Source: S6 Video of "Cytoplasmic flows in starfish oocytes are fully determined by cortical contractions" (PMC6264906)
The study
The authors film maturing oocytes of the bat star Patiria miniata during the surface contraction wave of meiosis I, track the cell outline, measure movement of the cytoplasm by particle image velocimetry, and compare it with a hydrodynamic model.

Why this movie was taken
It is an additional example cell, used to look at movement of material close to the cell surface, which is hard to measure directly. It is a single-panel, grey-scale transmitted light movie of one oocyte, with no fluorescent marker; contrast inside the cell comes from natural yolk particles (1 to 2 µm). No inhibitor is mentioned for this cell. Maturation is normally started with 1-methyladenine; whether the jelly coat was removed here is not stated. The paper's 2D transmitted light movies were mainly taken at one frame per second, but the interval for this movie is not stated. No clock or scale bar; oocytes are about 180 µm across.

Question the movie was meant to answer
How do the cell outline and the yolk particles move during the surface contraction wave, both near the surface and deeper inside?

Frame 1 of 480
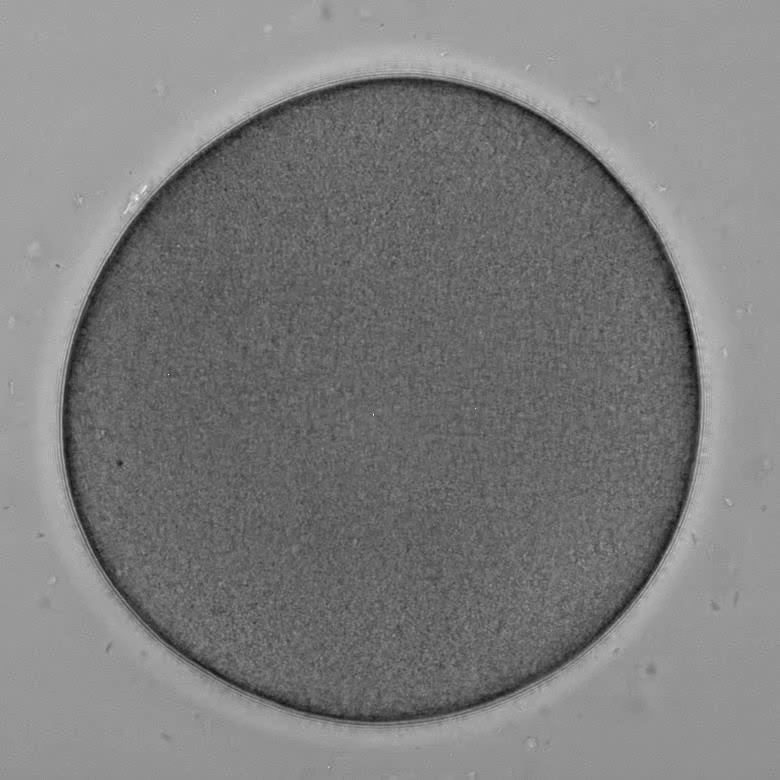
This is a single bat star oocyte in meiosis I, a cell that must divide very unequally, giving off a tiny polar body at the animal pole while keeping nearly all its yolk. Its main mechanical part is the cortex, a thin actomyosin layer under the plasma membrane that encloses viscous, yolk-packed cytoplasm. In other work on starfish oocytes, Cdk1-cyclin B activity falls off as a gradient at the end of meiosis I. This releases RhoA, probably through its activator Ect2, so a band of active Rho and myosin II travels from the vegetal to the animal pole (PMC5636809). The experiment asks whether that moving band of tension squeezes the cell and drives the cytoplasm, with yolk particles serving as natural tracers near the surface and deeper inside.

For now the oocyte shows no furrow or polar body bulge. Its outline is smooth but not perfectly circular: the flank beside the bright debris is slightly flat, and the cell is about 4% shorter along the axis through that flank than across it, so cortical tension may already be a little uneven. Yolk fills the interior uniformly, and no large clear germinal vesicle is seen, which fits a nucleus that has already broken down, although it could lie out of focus. Nothing yet marks the animal pole, so the wave's direction cannot be predicted, and one frame cannot show whether the yolk is moving.

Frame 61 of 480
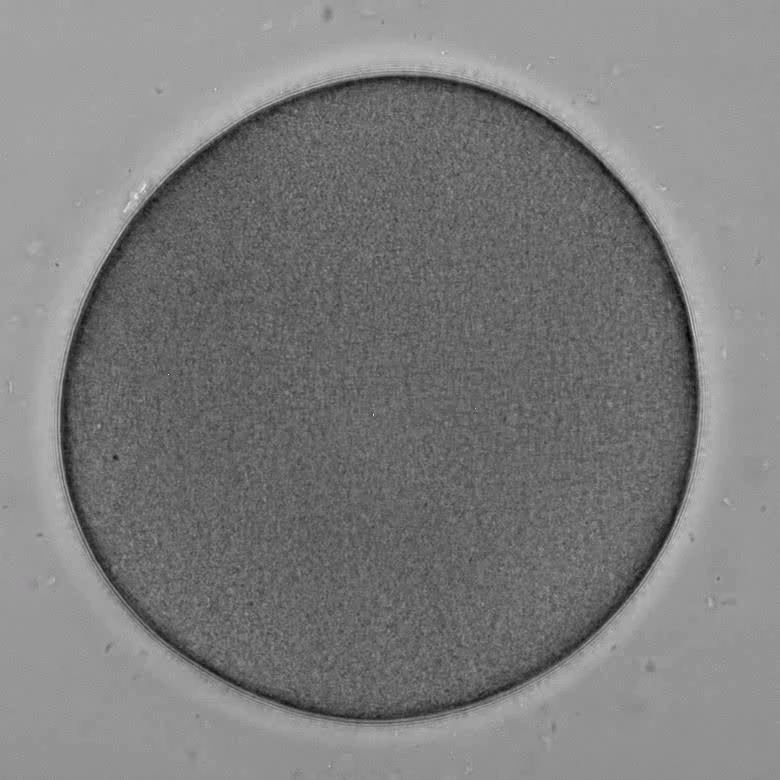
The oocyte's cortex is still quiet, but its yolk is beginning to move. No contraction band crosses the surface: every diameter holds to within about 1.5 µm (taking the cell as about 205 µm across, from the scale bar on the flow movie of this same cell), and no stretch bulges or indents. The flatter flank beside the debris persists. Cortical tension is therefore changing little, perhaps because Cdk1-cyclin B still holds Rho signalling back, though this movie cannot show either protein.

Relative to the cell, yolk in the central part of the oocyte starts almost still and by the end of the interval streams toward the debris flank at about 4 µm/min. The dark inclusion near the surface creeps along the adjacent cortex toward the same flank by only about 1.5 µm, so near-surface movement lags behind the deeper stream. Rigid rotation would not move the centre of the cell past its own outline, so weak internal flow is likelier. Its cause is not visible; small tension differences along the cortex could drive it before the outline changes. The animal pole remains unidentified.

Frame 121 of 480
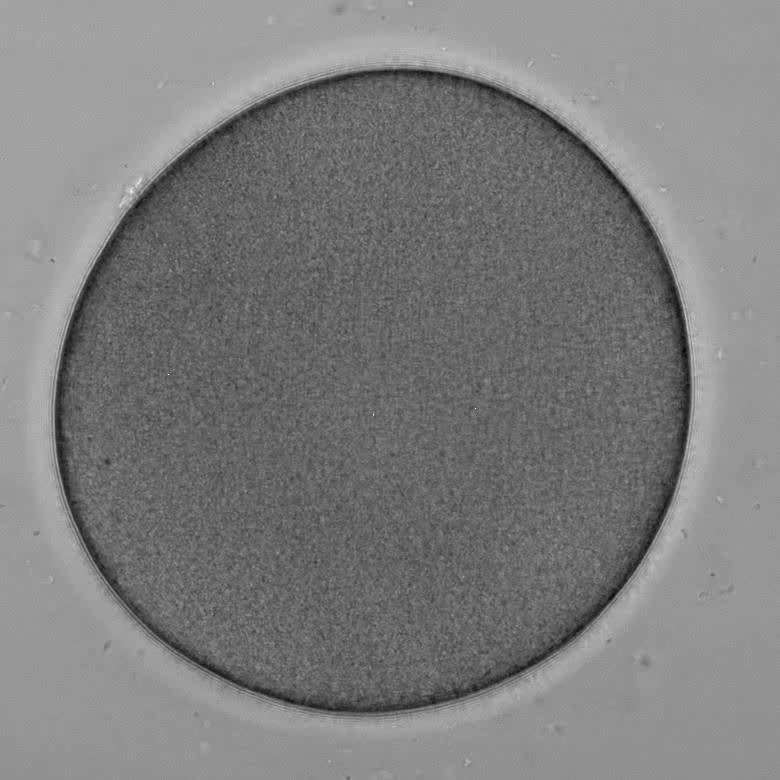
The oocyte's yolk now circulates while its cortex still shows no travelling contraction band. Yolk in the middle of the cell streams toward the flat flank beside the debris at about 9 to 10 µm/min relative to the cell, and yolk under the cortex on the inclusion's side runs the opposite way at about 4 to 7 µm/min. This is the return path expected in a closed cell full of viscous fluid. The opposite side returns much more slowly, so the circulation is lopsided.

The dark inclusion follows the return flow. Early in the interval it stops creeping toward the debris flank, reverses, and moves about 4 µm away from it along the cortex. Opposite movement of centre and edge within one plane cannot come from rigid rotation or rolling of the cell, so real flow is the better reading.

The outline changes little: since the start the cell has become only about 2 µm shorter through the debris flank and about 1.5 µm wider across it. Weak differences in cortical tension, such as a slack region near the debris or a tenser one opposite, could therefore be enough to drive the flow, but neither is visible directly. The animal pole remains unidentified.

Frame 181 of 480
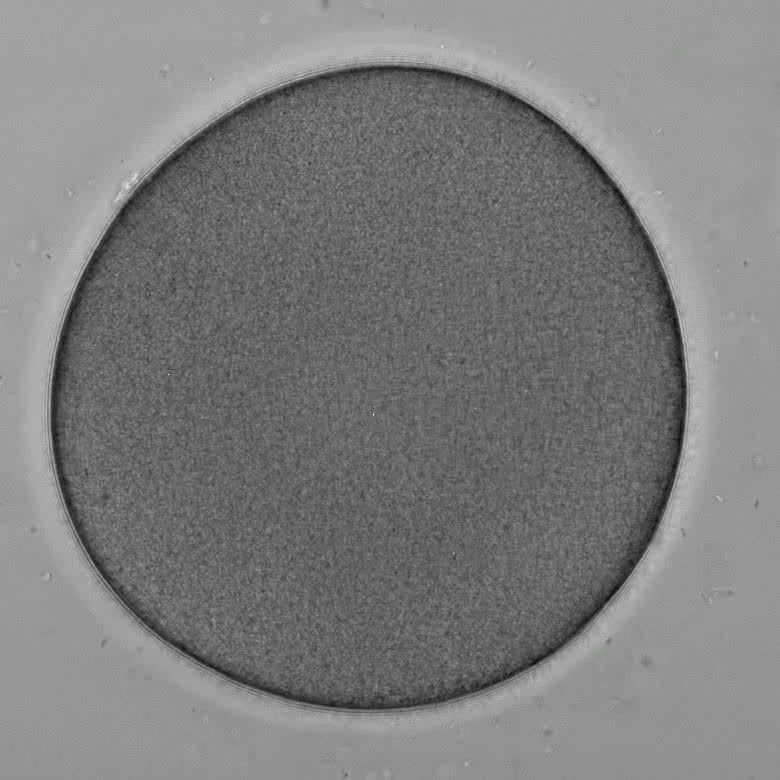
The oocyte's internal circulation reaches its fastest point so far, although no contraction band can yet be recognised in the outline. Yolk along the middle of the cell streams toward the debris flank at about 15 µm/min relative to the cell near the middle of the interval, then slows to about 10. Beneath the cortex on the inclusion's side it returns at about 8 µm/min, and on the opposite side it hardly moves.

The dark inclusion rides this return flow, travelling about 12 µm along the adjacent cortex, away from the flat flank. It also blurs, so it may be changing depth. The flat flank and the debris keep their place on the outline, so the cell is not turning in the image plane.

The shape responds only slightly: the cell lengthens by just under 2 µm through the debris flank and narrows by about 1.5 µm across it. In other work on starfish oocytes, tension at the animal pole falls below that at the vegetal pole in the minutes before the polar body bulges, and vegetal contraction pushes cytoplasm toward the animal pole (PMC3832532). The stream here would fit that if the animal pole lies near the debris, but nothing in the outline yet marks it.

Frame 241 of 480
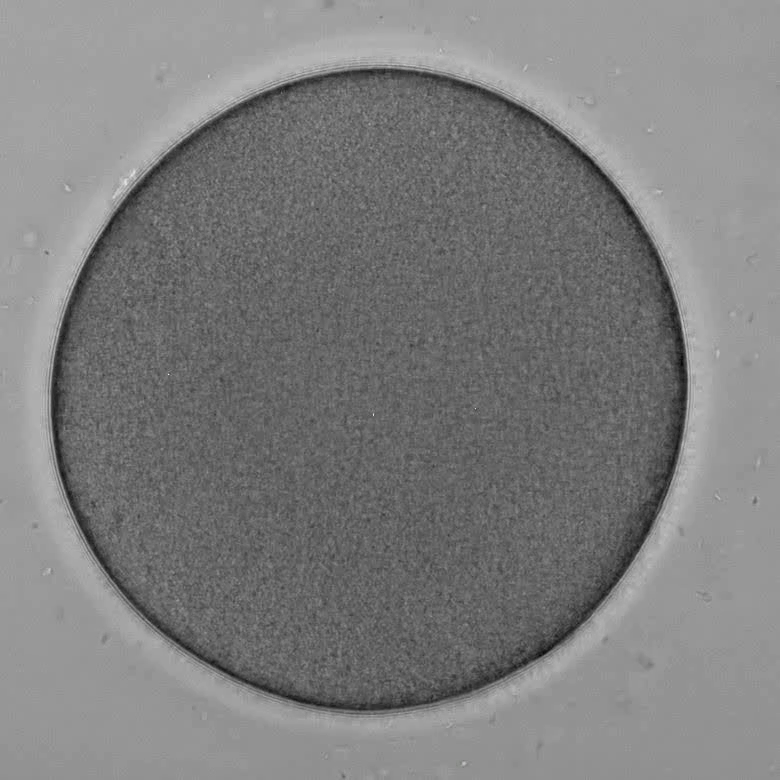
The oocyte is starting to narrow, probably the first faint effect of cortical contraction, although no local band, furrow or bulge can be recognised. Across the axis through the debris flank it loses about 3 µm, while its length along that axis stays the same. The debris flank has become rounder, so the slight flattening there is fading. The narrowing continues a trend from the previous interval, which makes slow loading of the cortex likelier than random shape change, although slight rolling or a focus shift could add to it.

The internal circulation is meanwhile running down. Yolk in the middle of the cell still streams toward the debris flank, but slows from about 10 to 6 µm/min, and the return flow beneath the cortex on the inclusion's side slows from about 8 to 6. The dark inclusion becomes fainter but can still be followed, moving another 9 µm or so along the cortex away from the debris flank. The driving difference in tension is therefore probably weakening, or being replaced by a different pattern of force.

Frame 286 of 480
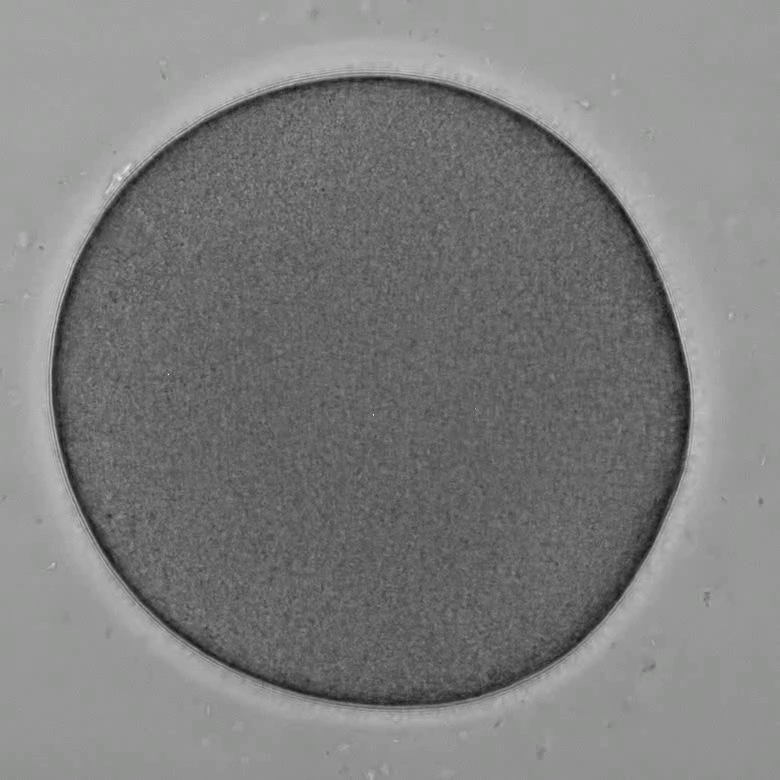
The oocyte's cortex is now deforming the cell, and this is the first convincing sign of the surface contraction wave. The cell narrows by about 5 µm across the axis through the debris and lengthens by about 5 µm along it. Two flanks on the side opposite the debris flatten, leaving a more curved cap between them. A ring of higher actomyosin tension would cut this optical section at two places, which fits the paired flattening, and the lower flat stretch shifts away from the cap. In other work the wave begins as a flattening around the vegetal pole (PMC5636809), so this cap is probably vegetal and the ring should be heading toward the debris.

The yolk changes direction as the ring forms. The stream toward the debris dies out in the middle of the cell at about two thirds of the interval and then begins to run the other way. At that moment yolk moves outward at both ends, at about 9 µm/min toward the debris flank and 6 µm/min into the far cap, as expected when a belt of tension squeezes the cell between them. The dark inclusion also stops moving away from the debris and turns back.

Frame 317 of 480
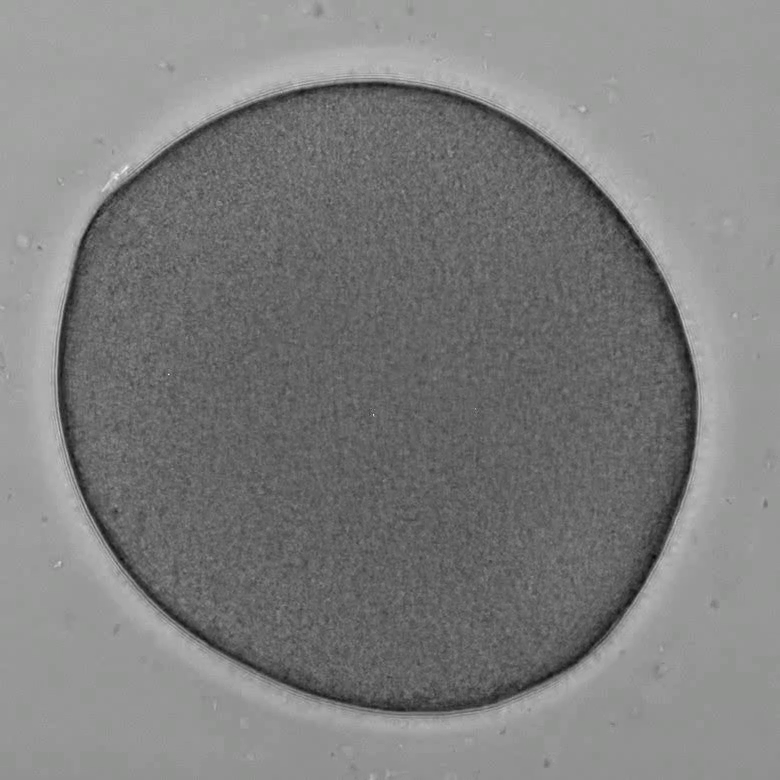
The contraction ring strengthens and advances toward the debris, pulling the oocyte into a rounded polygon. The two flat stretches now lie about 100° round the outline from the debris flank, having started further off, as a travelling ring cut twice by the optical section would. Between them the cell narrows by a further 5 µm and lengthens by about 6 µm along the axis through the debris.

A sharp shoulder rises beside the debris, ahead of the ring and separate from it. It probably marks the animal pole and the start of the polar body bulge. In other work the protrusion of the polar body does not depend on the contraction wave (PMC5636809) and begins where the animal cortex has lost tension (PMC3832532), so squeezed cytoplasm may help fill the shoulder without causing it. A blunter corner remains on the opposite, presumably vegetal, side.

The yolk now streams in the new direction. Along the middle of the cell it runs from the debris side toward the vegetal cap, speeding up from about 2 to 11 µm/min, while yolk beneath the contracting cortex moves toward the shoulder at about 3 to 6 µm/min. The dark inclusion goes with this near-surface flow by about 2 µm. Cortex drawn toward the ring could drag the yolk beneath it, with the deep stream closing the loop.

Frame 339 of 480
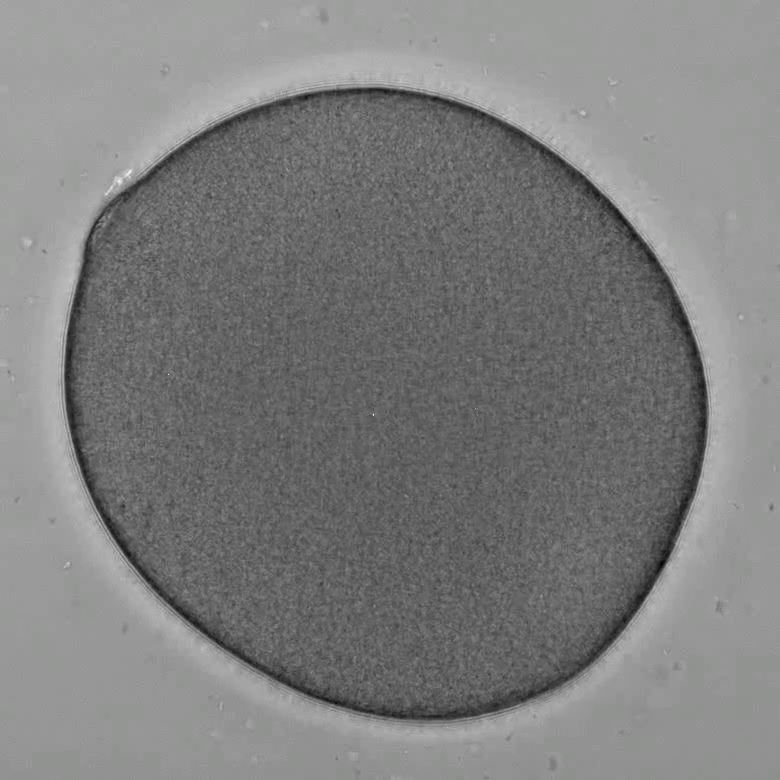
The contraction ring is passing the oocyte's equator while a polar body begins to form separately at the animal pole. The flat stretches lie about 90° from the shoulder on both sides, and the cell is still being squeezed there, narrowing by another 3 µm or so. The shoulder beside the debris sharpens into a small cap with a shallow dip on each side. Because the main ring is still far away, the dips are probably a local furrow at the base of the bulge; in other work tension rises at the bulge base while it drops at the tip (PMC3832532). A pale zone appears under the cap and grows clearer. It could be yolk-poor cytoplasm entering the polar body, although a tilted surface would look similar, and no separate body is visible.

Behind the ring, the lower vegetal flank recovers its curvature, as expected if tension is switching off there, but the vegetal corner itself becomes sharper.

Deep yolk streams from the animal toward the vegetal side at about 15 µm/min along the middle of the cell, while yolk beneath the equatorial cortex moves toward the cap at about 3 to 6 µm/min. The dark inclusion gains about 3 µm toward the cap.

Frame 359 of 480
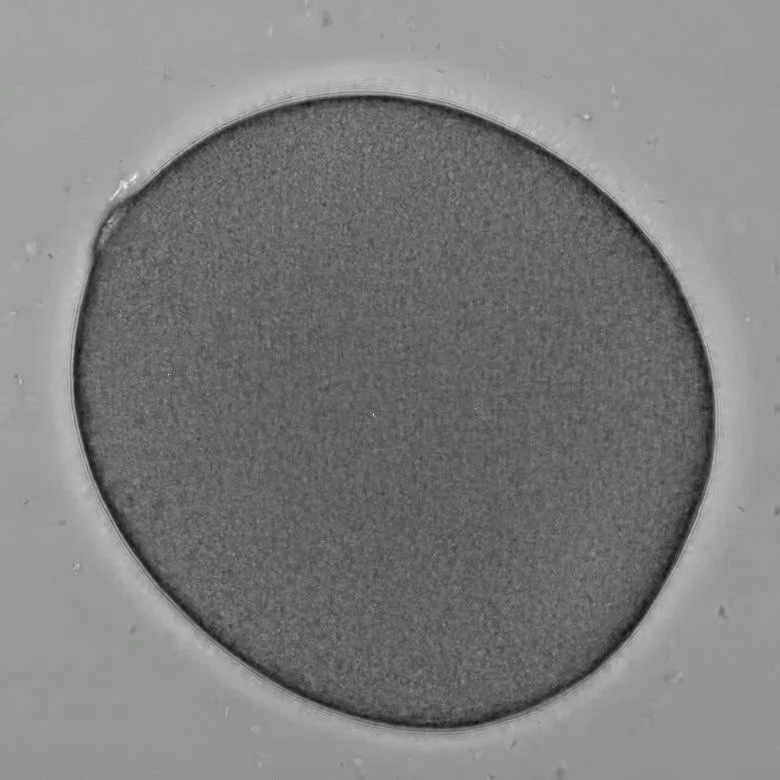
The oocyte is squeezed hardest around its equator while it pinches at the animal pole, probably forming its first polar body. The cell reaches its narrowest and longest shape, about 12% longer along the animal-vegetal axis than across it, and both then hold. The flat stretches left by the contraction ring move past the equator into the animal half, so the deformation still involves the whole cell.

The cap beside the debris becomes a distinct small dome about 17 µm across. The dips at its edges sharpen, most clearly on the side away from the debris, and the pale zone beneath gains a darker inner boundary, as expected if a furrow is closing between a yolk-poor polar body and the egg. This makes a mere surface fold less likely, but the cap has not visibly separated, and no spindle or chromosomes can be seen.

Yolk flow is near its strongest although the shape has nearly stopped changing. Deep yolk runs toward the vegetal side at about 17 to 19 µm/min, and near-surface yolk runs toward the animal pole at about 3 to 7 µm/min, carrying the dark inclusion another 3 to 4 µm. Flow without shape change suggests that cortex moving along the surface drives it, not squeezing alone.

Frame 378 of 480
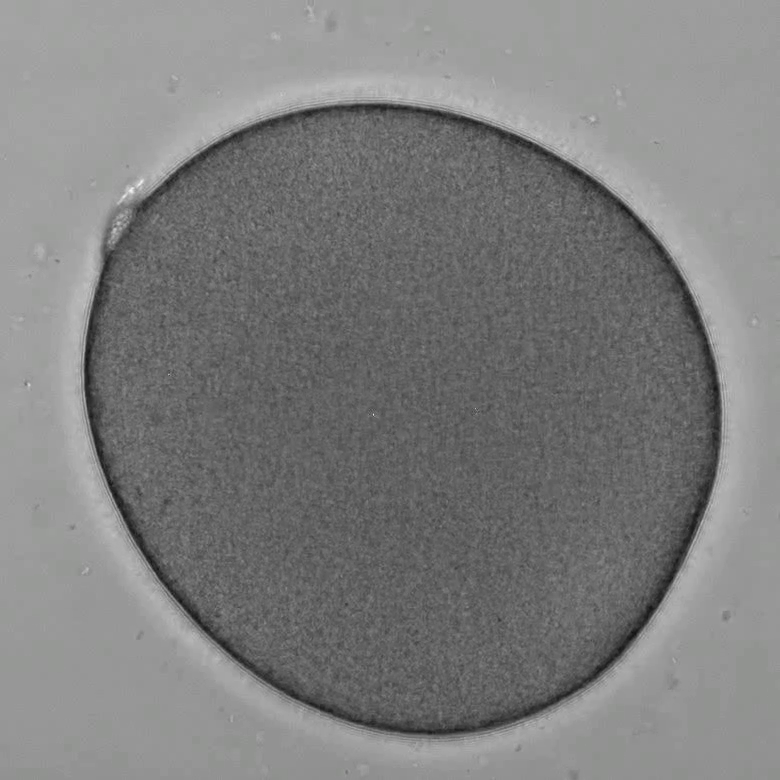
The oocyte is probably completing its highly unequal meiosis I division, sealing a small polar body off from the egg. The dome of the last note becomes a pale, finely granular lens about 16 µm long and 5 µm deep. A dark edge beneath it sharpens progressively until it almost continues the egg's outline, as expected if furrow membrane now lies between the two cells. This strengthens the polar body reading and the animal pole assignment, but a narrow cytoplasmic bridge could persist out of focus. The pallor suggests that little yolk was included, although a thinner optical path would also brighten it.

The contraction ring continues into the animal half, where flat stretches now lie roughly 55 to 75° from the polar body on the two sides. The egg has passed its greatest elongation: it widens by 1 to 2 µm across the animal-vegetal axis and shortens by a similar amount along it, so tension at the equator is probably easing.

Yolk flow stays fast. The deep stream runs away from the animal pole at about 19 µm/min in the middle of the cell and now reaches close beneath the pole, while yolk under the equatorial cortex moves toward the pole at about 5 to 9 µm/min.

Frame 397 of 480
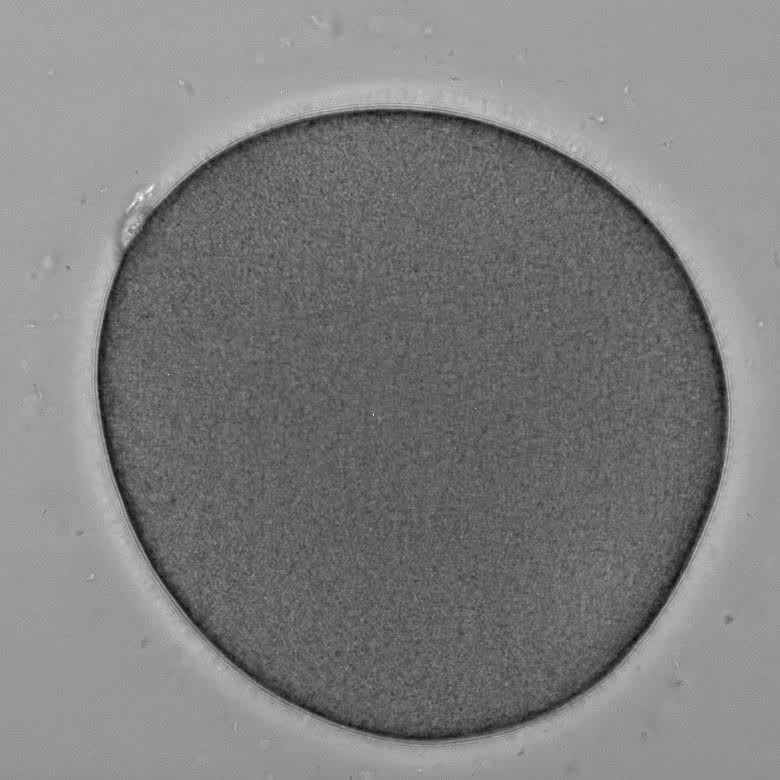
The contraction ring is closing on the animal pole, and the egg shortens toward it just after giving off its polar body. Flat stretches now lie about 45 to 60° from the pole. The egg shortens by about 4 µm along the animal-vegetal axis and widens by about 3 µm across it, because the equator is released behind the ring while the animal cap comes under tension. The inward movement of the flank beside the polar body is therefore probably contraction, not general relaxation.

The polar body's dark inner edge continues the egg's outline almost smoothly, and the dips beside it become shallower, which fits two sealed cells, although a remaining bridge out of focus is not excluded. The lens shortens from about 16 to 12 µm and thickens slightly. Its edge beside the debris stays in place while its far edge draws in, so the polar body is rounding up and not sliding along the egg.

Deep yolk beneath the pole now moves away from it at about 24 µm/min relative to the cell, faster than in the middle, as expected when the animal cap pushes inward. Near-surface yolk at the equator still moves toward the pole at about 4 to 9 µm/min.

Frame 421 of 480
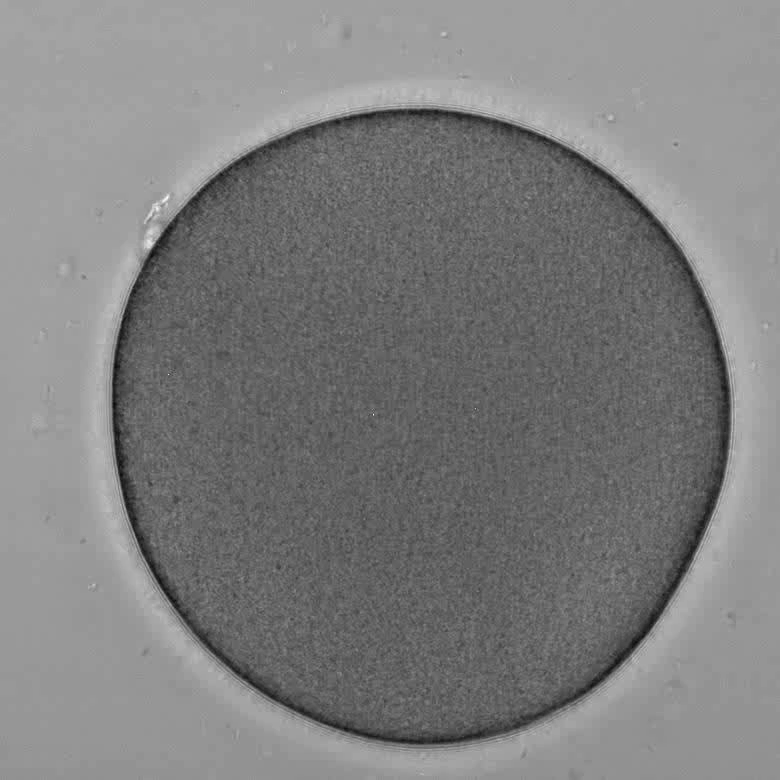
The contraction ring reaches the animal region, and the egg shortens rapidly along its animal-vegetal axis as the equator recovers. It loses about 6 to 7 µm in length and regains about 4 µm in width, so its outline becomes nearly circular. The round shape is a passing balance between a tightening animal cap and a relaxing equator, not general relaxation. The sides next to the polar body now carry the last flat stretches, about 35 to 45° from the pole, and the dips beside the polar body are almost gone. One far flank stays straight.

The polar body continues to round up: its profile shortens from about 12 to 9 µm and brightens, as expected for a small sealed cell minimising its surface. It keeps its place beside the debris.

Deep yolk streams away from the animal pole at up to about 28 µm/min close to the pole and 15 to 17 µm/min in the middle of the cell, the fastest movement so far. Near-surface yolk at the equator still moves toward the pole at about 3 to 9 µm/min. The layer beneath the animal membrane looks rougher, which could be a crumpling, shrinking surface or only a change of focus.

